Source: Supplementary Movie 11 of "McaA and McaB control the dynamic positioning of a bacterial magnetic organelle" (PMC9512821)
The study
Magnetospirillum magneticum AMB-1 makes magnetosomes, membrane-bounded organelles that hold magnetic crystals and are arranged in chains. The authors delete genes from a genomic region called the magnetotaxis islet, including mcaA and mcaB, and test what they do in chain organisation.

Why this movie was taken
It is the long time-lapse of living ∆mcaB cells (mcaB deleted), one of a set that also covers ∆MIS (whole islet deleted) and ∆mcaA. Cells express Mms6-GFP (green), a marker of crystal-containing magnetosomes. Left panel: GFP merged with bright field (grey); right panel: GFP alone. Inclined-laser (HILO) fluorescence microscopy, cells under a gellan gum pad at 28 °C in about 10% oxygen. The clock (hours:minutes) runs from 00:00 to 10:44; over 323 frames this is about 2 min per frame, although the movie description says 1 min. No scale bar.

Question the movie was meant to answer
Where in the cell are the labelled magnetosomes, and does their position change over time, including around any cell division?

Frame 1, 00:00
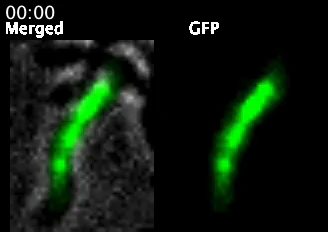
In this ∆mcaB cell, crystal-containing magnetosomes appear to lie in an elongated array along the long axis. Mms6-GFP, which marks them, forms a nearly unbroken band, brightest in one half of the cell and running through the middle, with a separate focus at its other end. The band follows the bend of the cell body, as expected of a chain held along the envelope rather than organelles loose in the cytoplasm. Dim signal and the dark cell body continue past both ends, so neither end lies at a pole.

From other work, magnetosomes form from the inner membrane, take up iron and grow magnetite. The actin-like protein MamK, with adaptors such as MamJ, organises them into a chain that acts as a compass needle and must be shared between daughters at division. Deleting mcaB tests whether an islet protein adds another layer of positional control, such as spacing crystal-bearing magnetosomes or anchoring them along the cell.

Magnetosomes are only tens of nanometres across, so neighbours blur together and the brightest stretch is saturated; the band cannot prove close packing. The fainter signal toward the poles may be Mms6-GFP outside the chain, sparser magnetosomes, or blur. I see no clear division constriction. The coming hours will show whether the band and the separate focus hold their places, drift, or are split between daughters.

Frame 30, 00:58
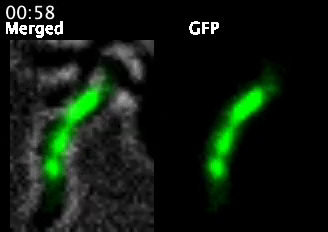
The ∆mcaB cell holds its magnetosome array in place over this hour, while the labelled organelles show small local changes within it. The bright stretch, middle stretch and far focus keep their order and approximate places along the cell; most of their apparent shift is shared by the bright-field surroundings, so it is not transport. That fits magnetosomes tethered to a scaffold, probably MamK filaments, and argues against free diffusion: in AMB-1 without MamK, magnetosomes wander visibly within minutes (PMC5550748).

A dimmer waist between the bright and middle stretches shows by about 00:20, deepens by 00:38 and persists. A few magnetosomes may have moved apart there, but mild bleaching could also expose a sparse point hidden by saturation, as the faint polar signal weakens too. The gap before the far focus partly fills from 00:20 to 00:48 and reappears by 00:54–00:58, so that link is not a lasting rearrangement.

I see no division constriction, so the waist alone is not evidence of chain splitting between daughters.

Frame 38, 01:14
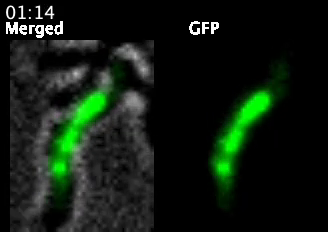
The ∆mcaB cell keeps its magnetosome array in place for another 16 minutes: bright stretch, waist, middle stretch and far focus hold their order and nearly constant separations. Their small displacement is mostly shared by the bright-field surroundings, so there is no evidence that the chain is being carried along the cell. This supports continued tethering, though without resolving the filaments or the tether.

The joints within the array look less fixed. The gap before the far focus narrows at 01:00–01:02 and is clear again from 01:06 to 01:14. The waist between the bright and middle stretches is a little fuller at 01:14, so over this interval it is not a steadily widening break. A few magnetosomes may be jostling locally, but focus variation could produce the same flicker. I see no constriction indicating division.

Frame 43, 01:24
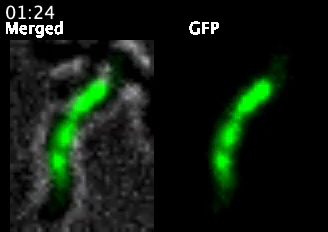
The ∆mcaB cell still holds its magnetosomes in the same order: bright stretch, middle stretch, far focus. Most of their displacement is shared with the bright-field surroundings, so the chain is not being transported, which again fits tethering to a scaffold.

The joint between the bright and middle stretches is the least settled place. It thins at 01:18, fills at 01:20, then is thin again at 01:22 and thinnest at 01:24. A few magnetosomes there may be loosely held and shifting, but a reversal within minutes could also come from focus, so this is not yet a separation.

Beyond the far focus, dim Mms6-GFP signal forms a faint patch toward the pole at 01:16–01:20, fades at 01:22, and at 01:24 is stronger right beside the focus. This could be a sparse, mobile magnetosome or membrane-borne Mms6-GFP; directed movement is not shown. I see no division constriction.

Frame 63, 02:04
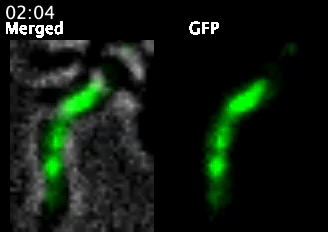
The ∆mcaB cell keeps its magnetosomes in the same order for another 40 minutes, but the joint between the bright and middle stretches is opening, probably as the cell begins to divide there. Mms6-GFP at the joint falls from about 60% of the bright stretch's saturated level at 01:24 to about 40% at 02:04, while the gap before the far focus changes much less, so bleaching alone does not explain it. From about 01:46 the dark cell body also narrows at the joint in bright field, as expected of an early constriction.

The bright stretch turns relative to the rest, sharpening the bend at the joint, and its magnetosomes turn with the cell body. That fits a chain held to the cell, with constriction, growth or contact with neighbours probably bending the body.

The middle stretch is dimmer and narrower from about 01:38 onward, while the far focus stays bright. Magnetosomes may have thinned out there, but tilt could also contribute. Faint Mms6-GFP patches toward the far pole come and go without a clear path.

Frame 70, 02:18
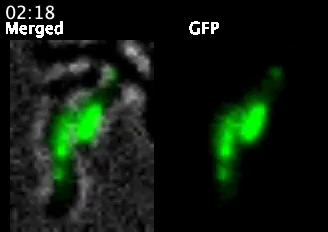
The ∆mcaB cell now appears to complete division, splitting its magnetosome array between two daughters. The joint between the bright and middle stretches thins by 02:08; at 02:12 the Mms6-GFP band is broken and bright-field halo fills the gap. By 02:18 the bright-stretch daughter has slid back and pivoted, lying beside the other daughter's new end. This shift happens within 2 minutes and is much larger than that of the surroundings, so it is probably released bending stress or pressure from neighbours rather than magnetosome transport. In the related *M. gryphiswaldense*, bending at an asymmetric constriction helps lever the chain apart; the bend here may do the same.

Each daughter inherits magnetosomes nearer its new pole, with little signal toward the old one, as expected when a midcell array is cut. The bright daughter's share is shorter and more concentrated, but while the two lie apart (02:10–02:16) their summed Mms6-GFP signals differ by less than a tenth. Saturation hides part of the bright share, so this does not prove equality, but it gives no clear sign of uneven inheritance. In wild-type AMB-1, shares are close to equal (PMC5550748).

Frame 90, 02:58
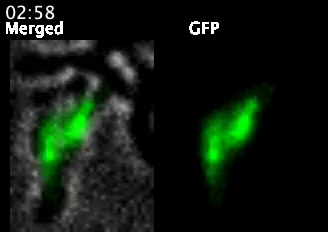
The bright ∆mcaB daughter moves its inherited magnetosome block away from the new pole. Measured against the bright-field surroundings, both ends of the block hold until about 02:36, then advance together toward the old pole by roughly a quarter of a cell width by 02:58, with little change in length. The cell's own new-pole end stays put, so this is movement within the cell rather than sliding. In *M. gryphiswaldense*, dynamic MamK carries a split chain from the new pole to midcell within about an hour (PMC5059902), whereas wild-type AMB-1 chains stay static after division (PMC5550748). The movement here resembles the former, though MamK is not labelled.

A small group runs ahead of the block. A focus stands apart toward the old pole around 02:24–02:38, merges with the block at 02:44, separates again at 02:50–02:54, and is a tapered tail by 02:58. A few magnetosomes probably loosen and rejoin; focus change could contribute.

In the other daughter, the band keeps its place, with its brightest focus still at the end toward the old pole. Beyond it, faint Mms6-GFP patches come and go, perhaps sparse magnetosomes or membrane-borne protein.

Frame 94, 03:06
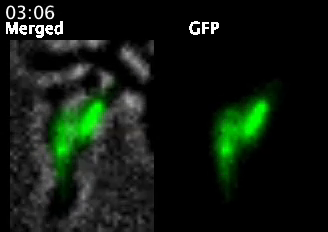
The bright ∆mcaB daughter draws its loosened magnetosomes back into one compact chain segment, which now lies near the middle of the cell. At 03:00 a dim Mms6-GFP focus stands apart from the block on the old-pole side. By 03:02 it has gone, and the block has become a longer, evenly bright bar in place of the core and tapered tail. The bar persists to 03:06, and both its ends have moved a little further toward the old pole after allowing for the drift shared with the surroundings. The main block therefore continues its inward movement, perhaps driven by MamK filaments, while a few magnetosomes detach and rejoin. The focus at 03:00 appears in a single frame, so refocusing could account for that one episode, and saturation hides rearrangement inside the bar.

The other daughter keeps its band in place, with the brightest focus at the end away from the new pole and fainter, patchy signal nearer it. Faint signal continues beyond the band toward the old pole.

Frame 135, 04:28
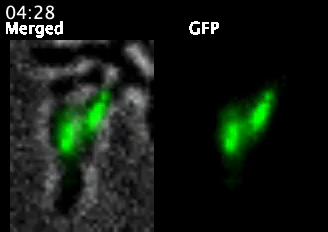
The two ∆mcaB daughters keep their main magnetosome segments in place for another 82 minutes, while labelled organelles regroup within each. In the bright daughter, a small Mms6-GFP group again stands apart from the block on its old-pole side at 03:20, forms a tapered tip around 03:26–03:32, is a clearly separate focus at 03:40, and has rejoined by about 03:50. The chain is then a continuous bar to about 04:24, before a small focus begins to stand out beyond a shorter core at 04:28. A few magnetosomes probably loosen and rejoin repeatedly, though focus could contribute. The block's displacement is shared with the surroundings and its ends stay fixed, so its inward movement after division has stopped.

In the other daughter, a faint patch near the old pole lasts from about 03:08 to 03:24, then fades. A brightest focus plus patchy signal gives way, after fluctuating, to a compact bar by 04:28, still nearer the new pole than midcell. Magnetosomes may have gathered there, perhaps along MamK, or the segment may have come into better focus. I see no new constriction.

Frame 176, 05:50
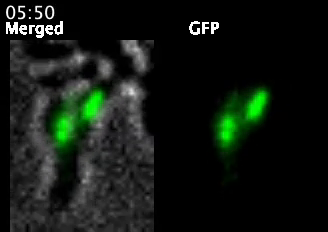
The bright ∆mcaB daughter detaches a small magnetosome group toward its old pole, then takes it back, leaving a more compact chain. The focus moves outward from 04:32, is farthest and clearly separated at 04:42, then steps back through 04:46 and 04:52 and merges by 04:56, an excursion of about a third of a cell width. Because it can be followed out and back, a real mobile group is more likely than a focus change. The block becomes a longer bar, then shortens by 05:50. Allowing for shared drift, its new-pole end moves slightly toward the old pole while its old-pole end holds. That fits gathering, perhaps along MamK, rather than one-way transport.

The other daughter holds its segment in place, near the new pole. Its Mms6-GFP looks two-lobed from about 04:38 to 05:04, dim and patchy at 05:08–05:12, and compact again from 05:22, so its internal arrangement remains unsettled or its focus varies. The surrounding haze fades by 05:50, perhaps from bleaching. I see no clear new constriction.

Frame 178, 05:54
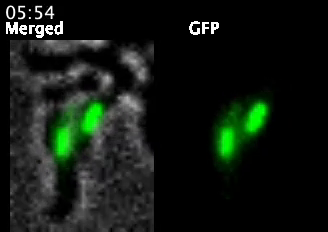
Both ∆mcaB daughters keep their magnetosome segments in place over these 4 minutes. The two segments move by almost the same distance and in the same direction as the neighbouring cells and bright-field surroundings, and their separation barely changes. The whole field has shifted, then, and neither chain is being carried along its cell, which again fits tethering to a scaffold, probably MamK.

In the second daughter, the uneven Mms6-GFP segment becomes a smooth, saturated bar, still nearer the new pole, with faint signal continuing toward that pole. The bright daughter's segment also fills out slightly at the same time. Two separate cells brightening together within minutes points to better focus more than to magnetosomes gathering or new Mms6-GFP being made. That weakens my earlier reading of patchy-to-compact changes in the second daughter as rearrangement, since focus alone can produce much of that difference. I see no new detached group and no division constriction.

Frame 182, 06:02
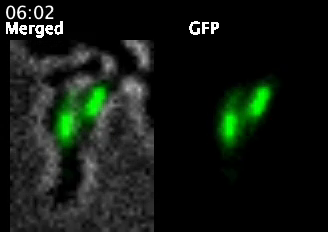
Both ∆mcaB daughters keep their magnetosome segments in place for another 8 minutes. The two segments shift together, by the same amount and in the same direction as the surrounding bright-field features, so the field moved and neither chain travelled along its cell. This again fits chains held to a scaffold, though MamK itself is not labelled here.

The one local change is in the second daughter. At 05:58 a small Mms6-GFP focus stands just off its main segment on the old-pole side while the bar looks shorter, and by 06:00 the focus is gone and the bar is fuller. A few magnetosomes may have briefly loosened and rejoined, as suspected earlier in the bright daughter, but a one-frame appearance could equally be a focus change. By 06:02 both daughters' saturated cores are slightly narrower, which points to focus or mild bleaching rather than loss of magnetosomes. I see no lasting separation and no new division constriction.

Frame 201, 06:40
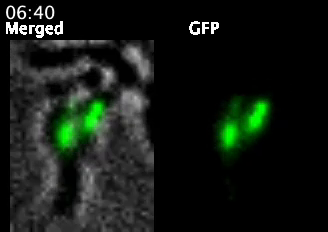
Both ∆mcaB daughters keep their magnetosome segments as distinct units, but the two segments end slightly closer together. Most of their movement is shared with the surrounding cells. The remaining approach builds up mainly between 06:14 and 06:28 and then holds, so it is not single-frame flicker. It is small, and it could come from the cells sliding or growing past each other, or from a shorter bright core in the second daughter, so I would not call it transport along either cell.

That second daughter's Mms6-GFP core is weighted toward its old-pole end at 06:14, then rounder and more compact at 06:28 and 06:40. Its magnetosomes may be regrouping within the segment, but it looks longer again at 06:34, and focus or bleaching could contribute. Its segment stays nearer the new pole, with faint signal beyond it.

The bright daughter's bar looks slightly two-lobed at 06:40, perhaps an uneven magnetosome arrangement; no group has detached. I see no new constriction.

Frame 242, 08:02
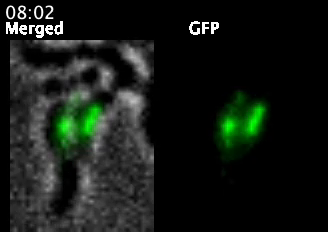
The second ∆mcaB daughter appears to loosen its magnetosome segment, while the bright daughter's chain twice partly separates and closes again. In the second daughter, the brightest Mms6-GFP shifts toward the new pole by about a third of a cell width, mainly between 07:04 and 07:36, because the half of the segment facing the old pole dims. At 07:42–07:46 a small focus stands apart on that side; by 07:48 only one main focus is bright, with a dim tail toward the old pole, and at 08:02 patchy signal flanks it. Some magnetosomes may have spread along the cell, or part of the segment may have tilted out of focus. Uniform bleaching would not move the peak. Either way, this is not recentring at midcell.

The bright daughter's bar, slightly two-lobed at 06:40, has a deep waist from about 06:52 to 07:16, nearly closes around 07:20–07:24, opens again from 07:28 to 07:44, and is one smooth bar by 07:48. That duration makes single-frame flicker unlikely and fits two magnetosome groups loosening and rejoining, perhaps along MamK, though focus could contribute. No group leaves the chain. I see no clear new constriction.

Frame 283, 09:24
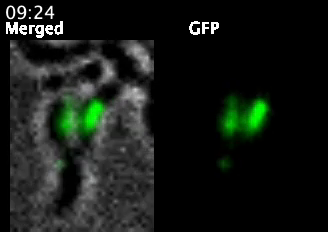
The second ∆mcaB daughter keeps its magnetosomes loosely arranged near the new pole and, near the end of this interval, seems to release a small group toward its old pole, while the bright daughter holds one compact chain. In the second daughter, the small Mms6-GFP focus persists to 08:44, blurs by 08:56, becomes a broad, dim bar at 09:10 and is an uneven streak by 09:24. The segment is not recentring at midcell. Some magnetosomes have probably spread along the scaffold. The bright daughter's bar fills out from 09:10 without matching recovery here, so a uniform focus or illumination change does not explain both cells, though tilt of one could.

At 09:16 a tail reaches from the segment toward the old pole for one frame. At 09:22 a separate focus appears close to where the tail ended, and stays at 09:24 at the edge of the cell body. It is probably a magnetosome or small group that left the chain, but it is not visible at 09:20, so I cannot follow it continuously and it may instead have come into focus.

The bright daughter's displacement is mostly shared with its surroundings, so its chain looks tethered. I see no clear new constriction.

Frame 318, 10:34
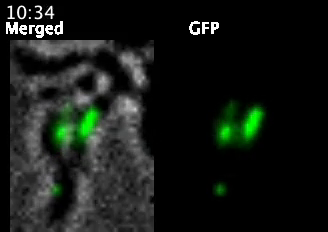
The second ∆mcaB daughter carries a small detached group of magnetosomes that moves along its side while both main segments stay put. The Mms6-GFP focus seen at 09:24 brightens into a distinct spot by 09:26–09:36 and stays visible in every frame to the end, so it is a lasting structure. After allowing for shared field drift, it moves a little under one cell width toward the old pole by about 09:48, holds to 10:02, returns about a third of a cell width by 10:08, and is slightly farther out again by 10:20–10:34. The old pole shows no matching extension, so cell growth does not explain this. It stays along one side of the body throughout. This slow, confined, back-and-forth path suggests a loosely held group, perhaps binding MamK intermittently or wandering along the membrane, rather than a freely diffusing one or steady transport; in AMB-1 without MamK, magnetosomes diffuse freely within the cell (PMC5550748). Cell roll could contribute.

The second daughter's main segment ends as a compact focus with a faint tail toward the new pole, which could be regrouping or focus. The bright daughter's chain stays compact and tethered. I see no clear new constriction.

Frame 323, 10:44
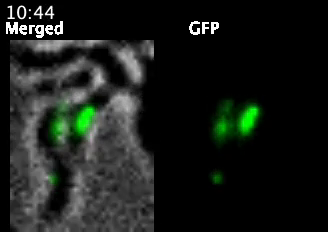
The second ∆mcaB daughter's small magnetosome group moves back toward the main segment, by about a third of a cell width after allowing for shared drift. The return builds up over these 10 minutes while the old pole shows no matching retraction; the whole field jumps near the end, so the individual steps are uncertain. The renewed reversal supports a loosely held group wandering along the cell's side, perhaps with intermittent MamK binding, over steady one-way transport, although cell roll could contribute.

That daughter's main Mms6-GFP focus spreads and dims by 10:38, partly sharpens at 10:40 and ends patchy, so its compact state did not last; focus and regrouping remain inseparable. The bright daughter's chain stays in place, ending slightly shorter and broader, perhaps through tilt.

The movie closes without a clear second division. Over nearly 11 hours, division split the array, the bright daughter's segment moved toward the middle of its cell within the next hour and then held, the second daughter's stayed near its new pole, and small groups shifted around both. Without mcaB, magnetosomes therefore still appear anchored, but this movie alone cannot show what McaB normally adds.

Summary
The ∆mcaB cell carries its crystal-bearing magnetosomes, marked by Mms6-GFP, as an elongated array following the body's curve (00:00). In such bacteria, MamK filaments and adaptors hold magnetosomes in a chain; neither is labelled here. Until 02:04 the array keeps its order while the joint between two stretches thins, bends and, from about 01:46, narrows in bright field. The band is broken at 02:12, and by 02:18 the cell appears to have divided, one daughter pivoting alongside the other.

Each daughter inherits a segment near its new pole. The bright daughter's whole segment moves inward by nearly half a cell width between about 02:36 and 03:10, reaching near the middle of the cell, then holds. Small groups leave and rejoin it (02:24–04:56), and a waist opens and closes twice (06:52–07:44). The second daughter's segment stays near the new pole, is compact around 04:28–06:40, and becomes dimmer and patchier from about 07:48. A separate focus appears there at 09:22 and moves back and forth along its side until 10:44. I see no clear second division.

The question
The movie answers partly. Magnetosomes occupy a long array through much of the cell before division (00:00–02:04), then a segment nearer the new pole in each daughter (02:18). The largest displacement accompanies apparent division (02:16–02:18) and is movement of the daughters, not transport within them. Within the next hour the bright daughter recentres its segment, while the second does not and ends, if anything, closer to its new pole (06:40, 10:44). Wild-type AMB-1 chains are reported to stay static through division (PMC5550748). Smaller local shifts are less certain because focus, tilt, saturation and bleaching could mimic them. One lineage cannot show what McaB does.

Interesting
1. The daughters behave differently: one segment moves to the middle within an hour, the other stays near its new pole for over eight hours. Such recentring is known in *M. gryphiswaldense*, where it depends on dynamic MamK (PMC5059902), and by electron microscopy ∆mcaB chains resemble that species', with crystals together at midcell (PMC13170167). Loss of McaB may therefore let MamK move the chain, with contact, slow growth or chain state deciding which daughter responds. I am fairly sure of the positions, unsure of the cause. Many divisions in wild type, ∆mcaB and *mamK* mutants, measured from both poles, would help.

2. A small focus moves back and forth apart from the second daughter's main segment (09:22–10:44), soon after a tail reached toward that place (09:16). It could be a magnetosome group held loosely by MamK or the membrane. I am fairly sure it moves, less sure why: cell roll is possible, and it cannot be followed continuously from the segment. Three-dimensional tracking with membrane and MamK labels, with and without MamK, would test this.

3. The joint bends before it splits, and the two shares look different in shape but have similar summed signal (02:10–02:16). Bending may help separate the chain, in which I have low confidence. Saturation leaves the true shares open. Unsaturated imaging, free-lying cells and electron microscopy counts of sister cells would test both.

